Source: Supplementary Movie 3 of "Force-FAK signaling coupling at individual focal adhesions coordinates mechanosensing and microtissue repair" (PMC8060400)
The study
The authors ask how mechanical force and focal adhesion kinase (FAK) signalling are related in fibroblasts, using micropost arrays, magnetic beads and a 3D wound model. In the wound model, cells in a collagen I gel compact it into a microtissue held between flexible PDMS cantilevers. About 24 h after seeding, a full-thickness cut is made in the centre with a dissecting knife and the tissue is filmed.

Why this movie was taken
It is one of three matching movies, of microtissues with FAK-null mouse embryonic fibroblasts expressing wild-type FAK, the talin-binding mutant FAK E1015A, or no FAK. By its listing and file order this one is the FAK-null tissue, after wounding. Single panel, one green channel; the paper does not say what the green reports in this movie (the re-expressed FAK constructs are GFP-tagged, but FAK-null cells should carry none, so the identity is not fully certain). 25 frames; no clock or scale bar is visible in the frames supplied. Related time-lapse imaging in the paper ran for 24 h at 30 min intervals, but this movie's interval is not stated.

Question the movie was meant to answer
How do the wound and the surrounding microtissue behave over time after cutting when the cells lack FAK?

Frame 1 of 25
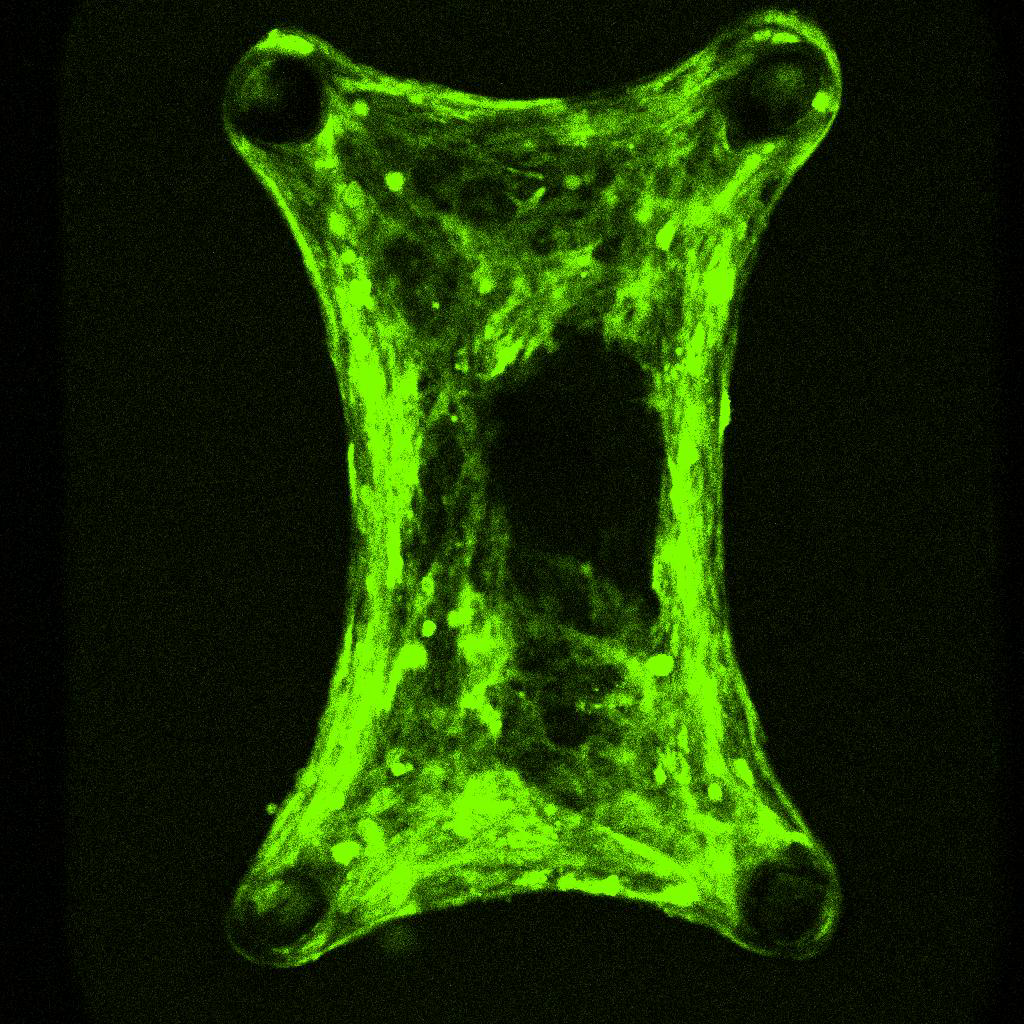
The fibroblasts have built a suspended tissue held on four flexible cantilevers, one at each corner, and keep it taut by pulling on the collagen I gel. Each cell's actomyosin bundles contract against the matrix through integrin adhesions, where talin links to actin and FAK normally helps control adhesion turnover, force signalling and migration. The inward-bowed free edges show that tension is balanced against the posts, so by this measure cells listed as lacking FAK can still compact a gel. Along both long sides the cells lie as dense, parallel bundles running from post to post, as expected where stress is uniaxial, while the middle is sparser and less ordered.

The knife has left a large gap in the centre, off to one side, bordered there by an intact cable-like band and on the other side by thin, loose strands. Its ragged margin shows no obvious continuous ring of aligned cells yet. Scattered round bodies are probably rounded or dying cells. In similar microtissues, contraction of the whole tissue starts closure, then fibroblasts moving along the rim tow and assemble a fibronectin scaffold that fills the gap, and a FAK inhibitor blocks closure mainly at that second stage (PMC4799373). The test is whether these cells can do both, or whether tension keeps the hole open. The label is unidentified, so I read it as cell distribution, not FAK.

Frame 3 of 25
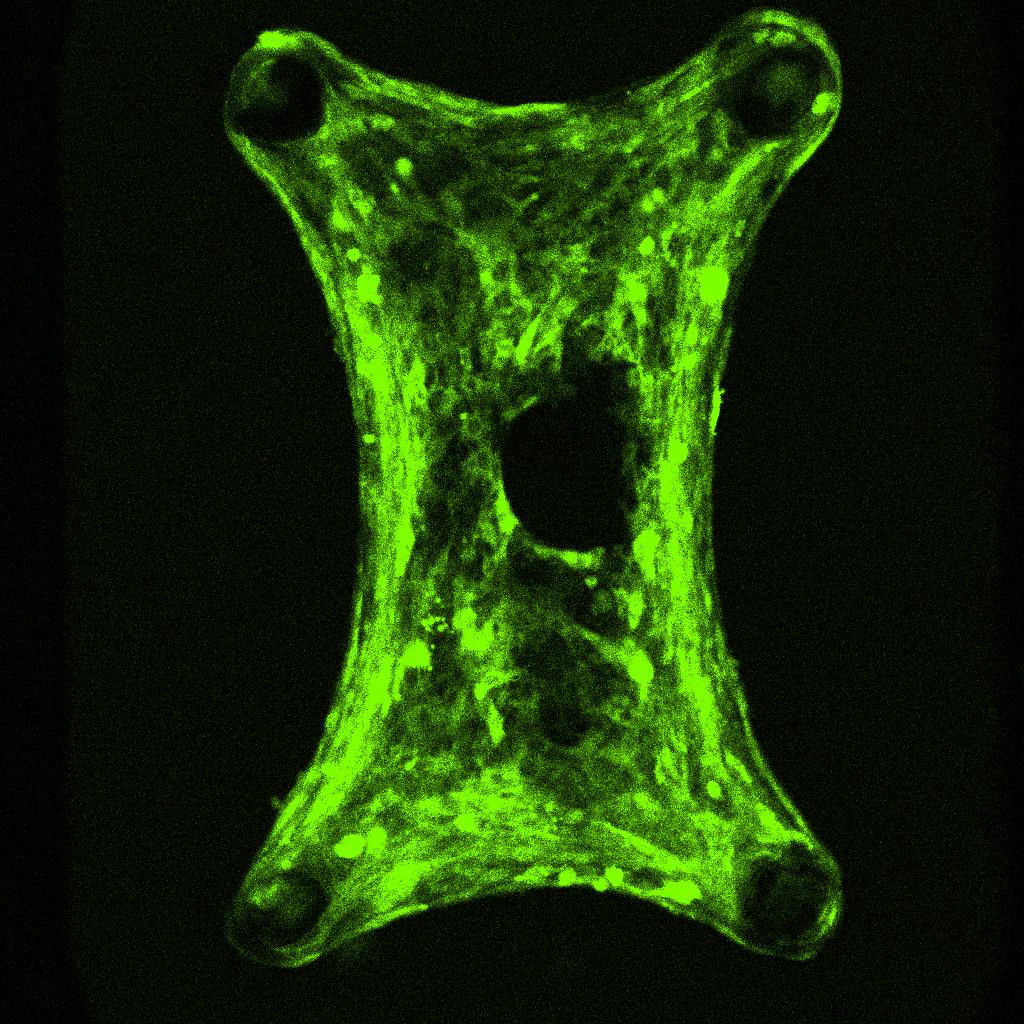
The tissue has begun to close the wound, and the gap loses close to half its area over two intervals. The margin on the cable-like side and the irregular upper end advance most, as dim cells or matrix extend into the gap. The margin beside the loose strands moves little more than the tissue's own outer border, but it changes from ragged to a smooth, concave arc, mostly by the first interval. Cells then gather and stretch along the lower rim as a brighter strip. A smooth arc suggests that the edge is under tension, probably from actomyosin in rim cells pulling on each other and on collagen, although the label cannot show this. The ring is only partial, since the upper corner stays irregular.

The waist narrows by about 5% while the posts barely move, so tissue contraction contributes, but the gap's width falls by about a quarter. If these cells do lack FAK, early closure does not require it. Below the wound, one round cell breaks into small fragments, consistent with apoptosis.

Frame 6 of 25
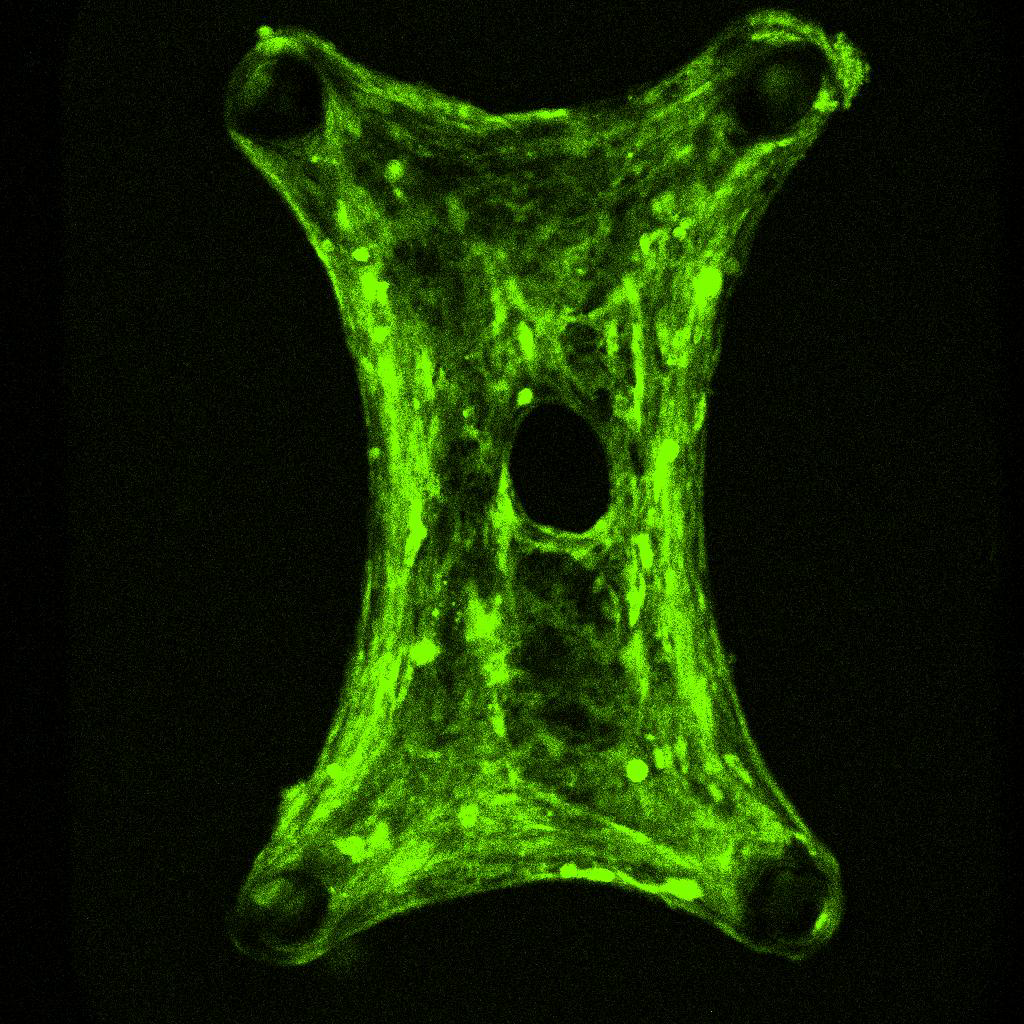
The tissue has turned the cut into a closed oval bounded by a smooth rim, and it keeps shrinking it to roughly half to three-fifths of its earlier area. Cells and matrix fill the irregular upper corner first, within one interval, leaving a thin, dim patch there. After that the oval shrinks more slowly, with length and width falling by similar proportions, each by somewhat under a fifth. The waist also narrows by about 5%, too little to explain the gap's loss, so local closure adds to overall contraction.

Along the lower rim, a thin strand forms inside the bright strip by the fifth frame, and curved strands then run parallel to the edge. Cells are probably aligning around the rim, pulling along it and advancing onto newly drawn or deposited matrix, as described in other fibroblast microtissues (PMC4799373). A stretched cell at the upper rim rounds up, perhaps to divide or because it loses adhesion. If FAK is truly absent, these cells can still organise a closing edge.

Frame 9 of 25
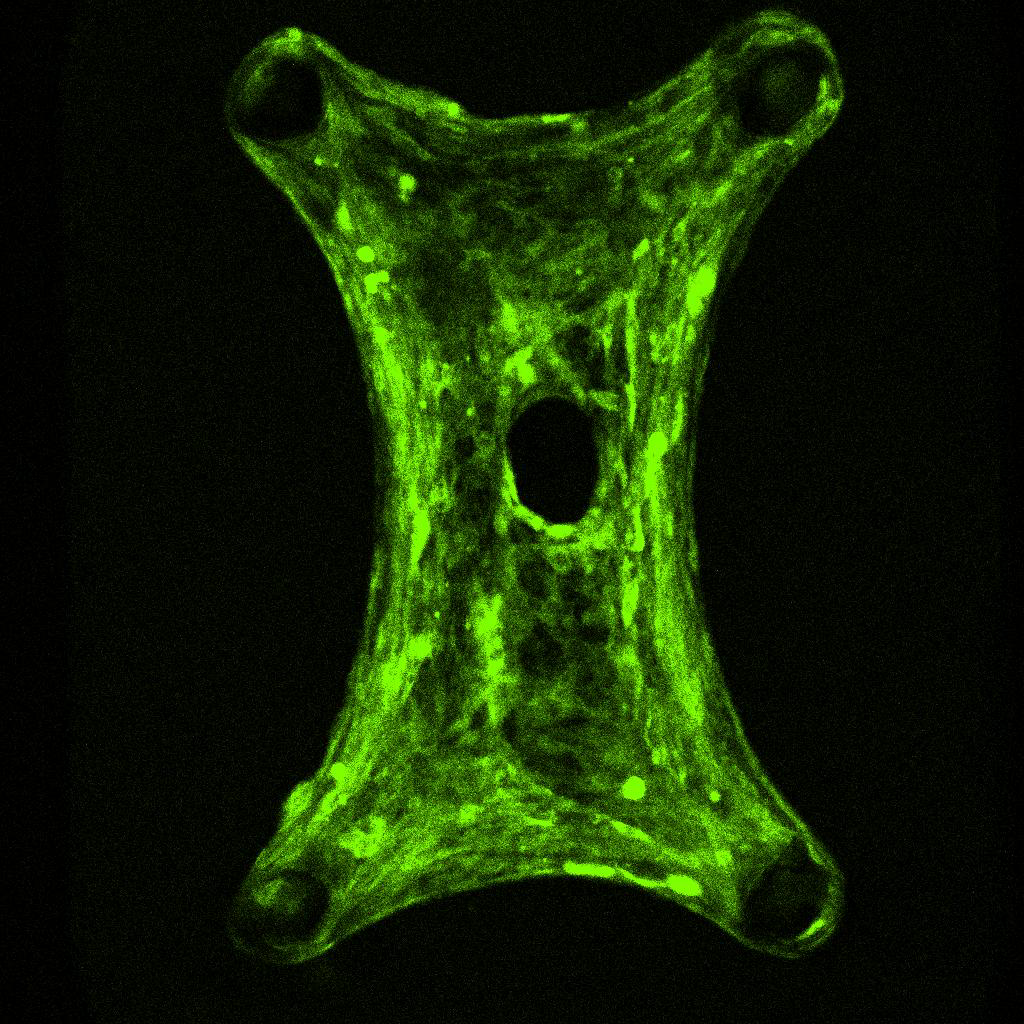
The tissue is still closing the wound, but much more slowly: the gap loses only about an eighth of its area over three intervals, roughly half of it in the first, and mainly in width. The gap narrows by 8 to 10% and the waist by about 5%, so whole-tissue contraction could supply much of this change, unlike the earlier phase when local closure clearly added to it. The gap's length changes by only a few percent, probably because tension along the post-to-post bundles resists shortening.

Meanwhile, cells organise more strongly at the rim. A stretched cell on one side and bright cells at the lower edge come to form an almost continuous, edge-hugging chain by the ninth frame, but the upper rim stays dim. These cells may be pulling along the edge, yet a better-lined rim has not sped up closure. The rounded cell at the upper rim elongates and joins a neighbour away from the edge, with no clear division, which argues against death. Below the wound, the sparse tissue becomes a coarser mesh around dark pores, perhaps as cells draw collagen into strands.

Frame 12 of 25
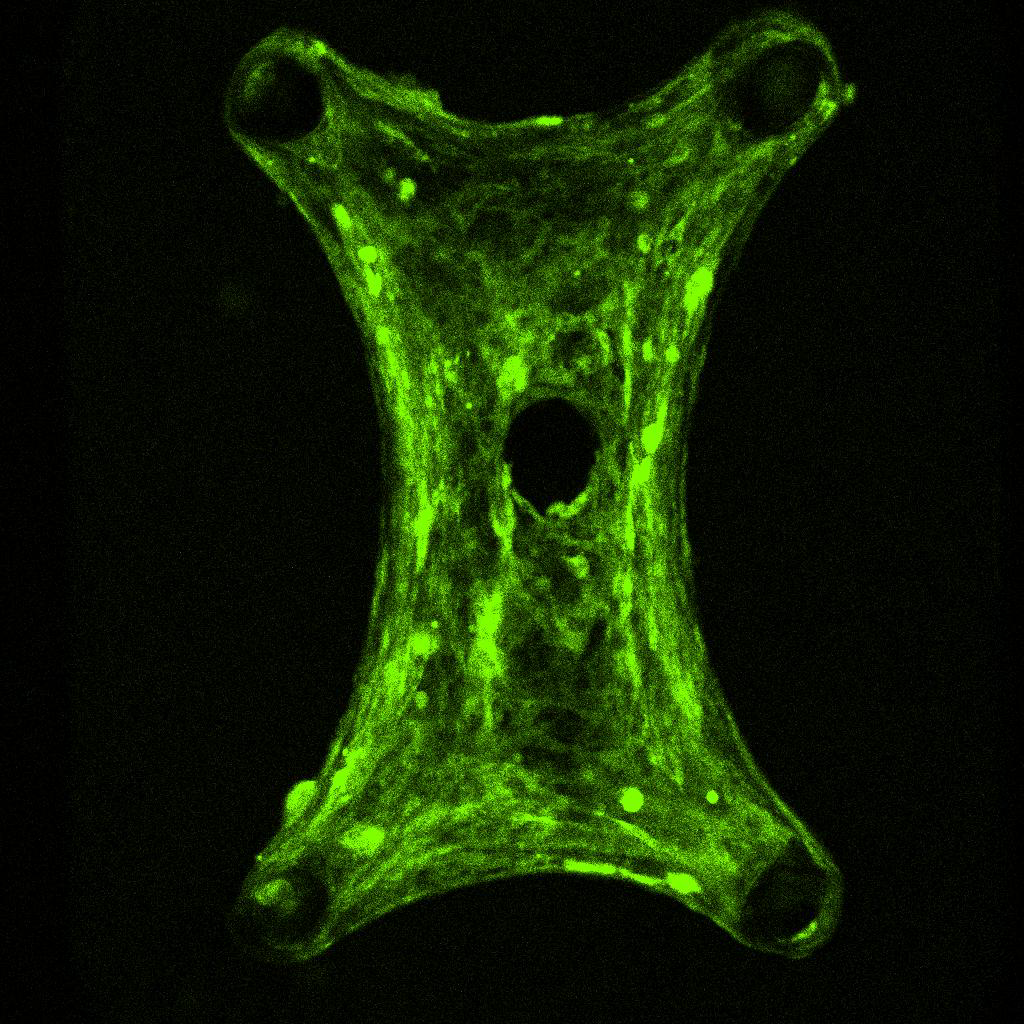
The tissue keeps closing the wound slowly, but along a different axis: the gap shortens by roughly a tenth, mostly between the tenth and eleventh frames, while its width holds or slightly increases. The waist still narrows by a few percent, so whole-tissue contraction is not translating into a narrower gap here. The lower margin advances instead, which points to local filling or pulling, and shows that post-to-post tension does not prevent shortening, as I suggested earlier.

The chain of rim cells proves temporary. The stretched cell at the side rounds up by the tenth frame, and an elongated cell, probably the same one, then lies off the edge, parallel to the post-to-post bundles. Cells at the lower edge bunch into a compact cluster, leaving a thin strand beside a pointed margin. Rim cells are probably releasing and remaking adhesions, so tension there becomes uneven. If FAK is absent, adhesion turnover has not stopped, though its rate cannot be judged without the control tissues.

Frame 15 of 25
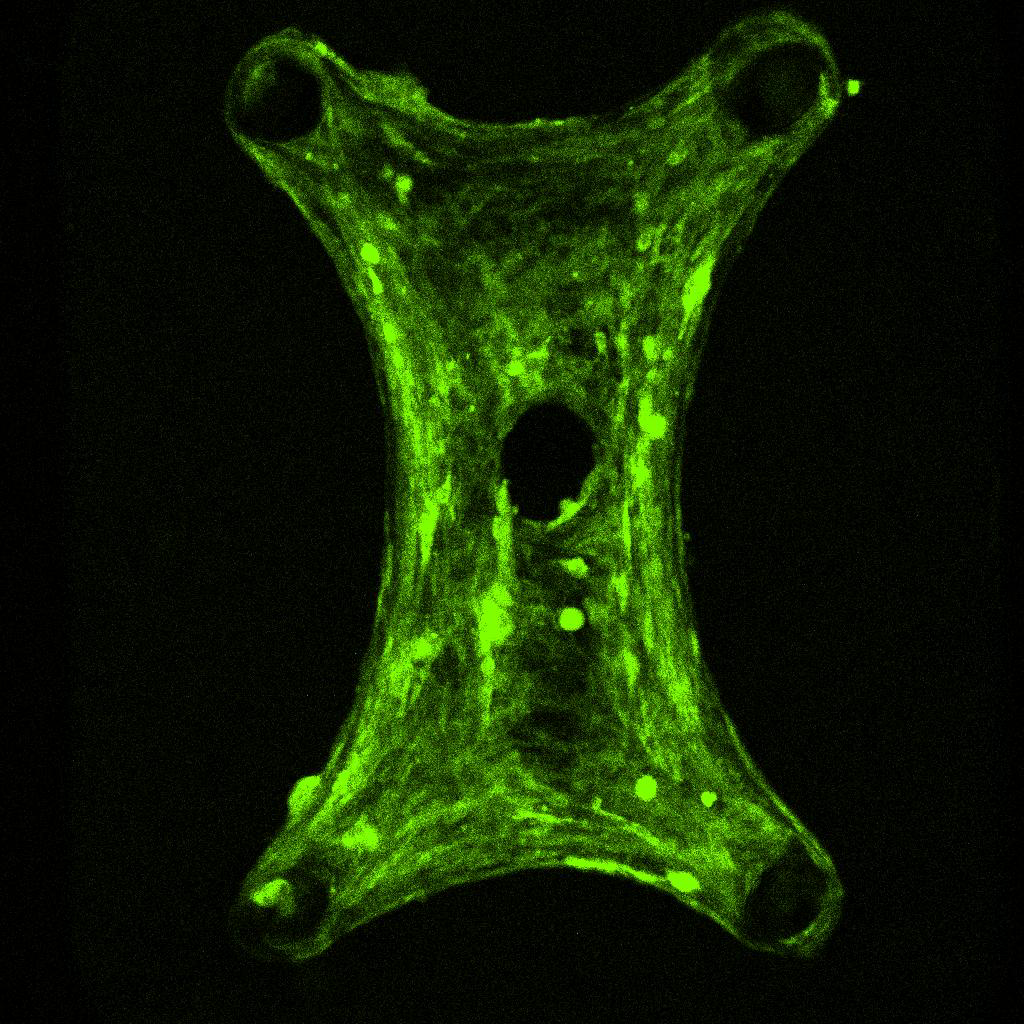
The tissue has stopped closing the wound and begins to let it reopen slightly: the gap gains about 6% in area and lengthens by 5% or more over three intervals, although the waist still narrows by about 3%. Contraction therefore continues without closing the hole. Probably inward pull at the rim no longer exceeds tension in the surrounding tissue, and too few cells are advancing into the gap.

The rim still remodels. The thin strand at the lower margin disappears within one interval, leaving a short stub, and the pointed edge rounds out and retreats, as if a tensed connection had released; most of the lengthening comes in that same interval. The neighbouring cell cluster stretches along the edge and by the fifteenth frame lies against a curved strand, so rim cells can realign without making progress.

Below the wound, a spread cell with a dark centre, probably its nucleus, gives way to a compact, bright sphere between the last two frames. It has probably rounded up, for mitosis or early death; neither division nor fragmentation is visible. Above the wound, a dark pore partly fills, so local gap filling may continue even where the main wound does not close.

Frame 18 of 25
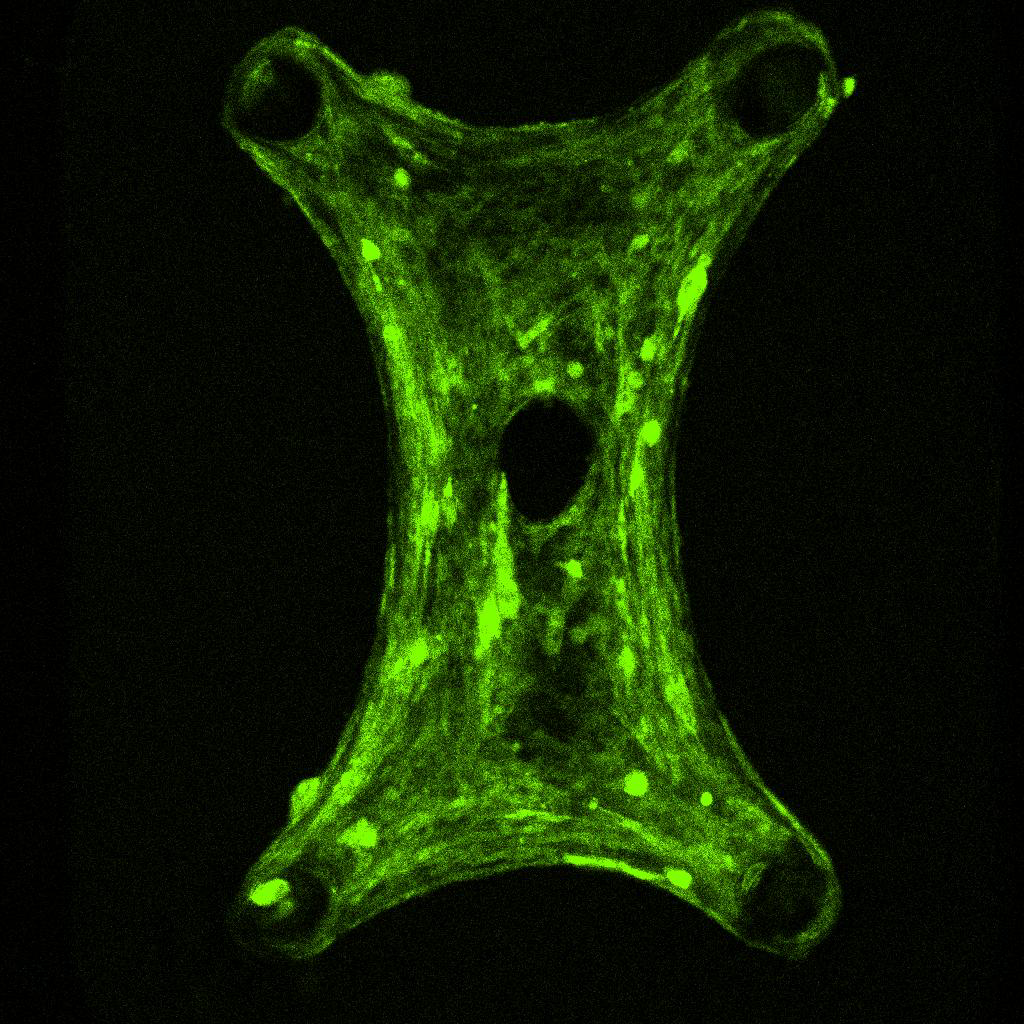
The tissue lets the wound widen a little further: the gap gains another 5 to 6% in area, with small increases in both width and length, while the waist narrows by about another 3%. Contractility therefore persists without closing the hole, and may even help hold it open by tightening the flanking bands. The hole now tapers toward its lower end. Beside that end, cells form a long, tapered spindle parallel to the post-to-post bundles, perhaps pulling along the tissue axis rather than around the rim.

The lower-rim cell loses its stretched shape, bulges from the edge as a round body, then is no longer distinguishable by the eighteenth frame, leaving a smooth margin with faint strands. It may have detached or flattened into the tissue. Near the upper rim, a compact cell sits close to the edge but brings no visible advance.

The sphere below the wound disappears within one interval, and two dim, spread bodies emerge nearby. This favours mitosis over the early death I considered, although the split itself is not seen. If these are its daughters, proliferation continues, yet too locally to refill the wound.

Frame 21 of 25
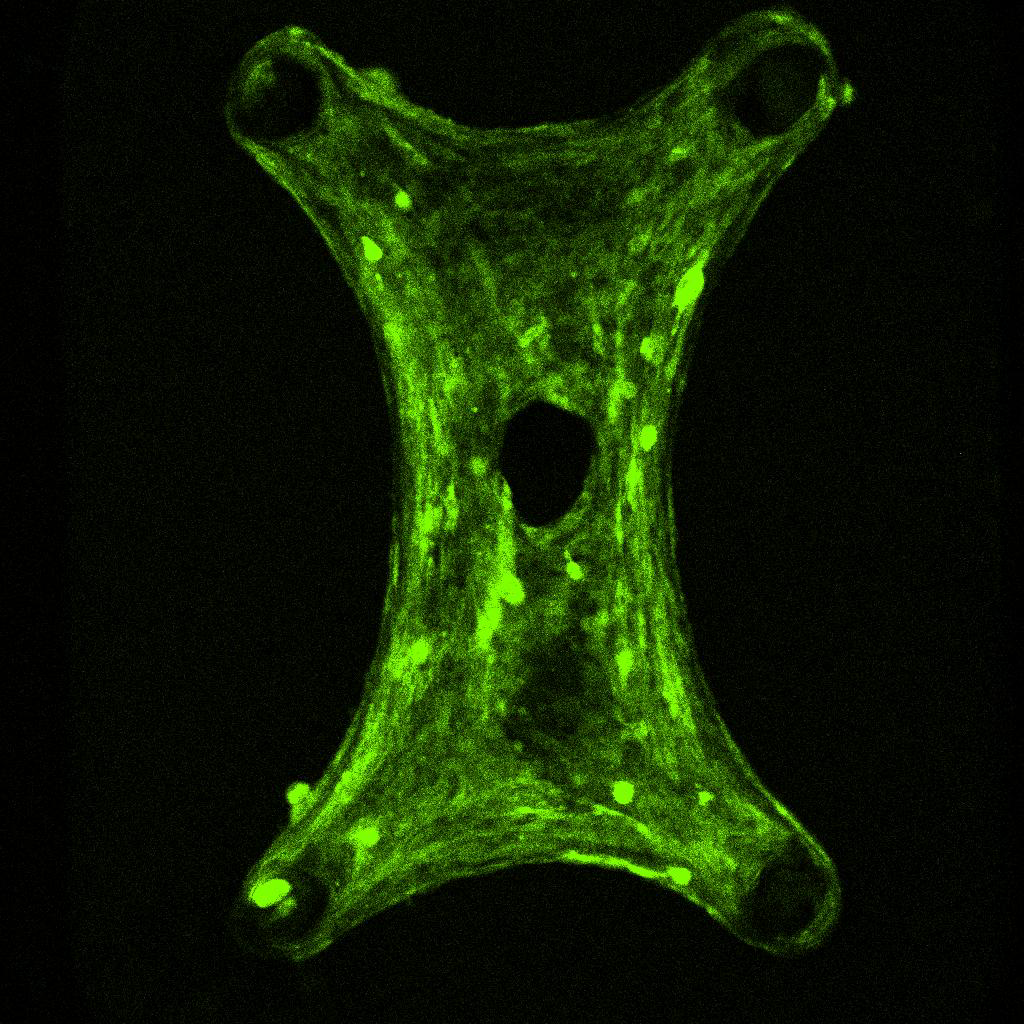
The tissue continues to contract around an open wound. The gap is largest around the nineteenth and twentieth frames, nearly a fifth bigger than at the twelfth, and then starts to shrink back, ending this span only a few percent larger than it began. The waist narrows by 2 to 3%, so the bands flanking the gap are what compact. Their cells probably draw collagen into tighter post-to-post bundles, and tension along the rim does not pull the opening shut.

The rim still changes shape. The compact cell at the upper rim loses its round form as a bright strip appears along the edge by the twentieth frame, and that margin then becomes straighter and more angular. The cell has probably spread and pulled along the rim, redistributing tension without advancing into the gap. Beside the lower end, the spindle's tip dims and blunts while a body at its base becomes rounder, suggesting weaker attachment or retraction.

The two dim bodies below the wound blend into the mesh. They may have spread, but I can no longer follow them, so division remains unproven. Failure to close while contraction persists fits poor coordination of force and migration without FAK, but this movie alone cannot establish that cause.

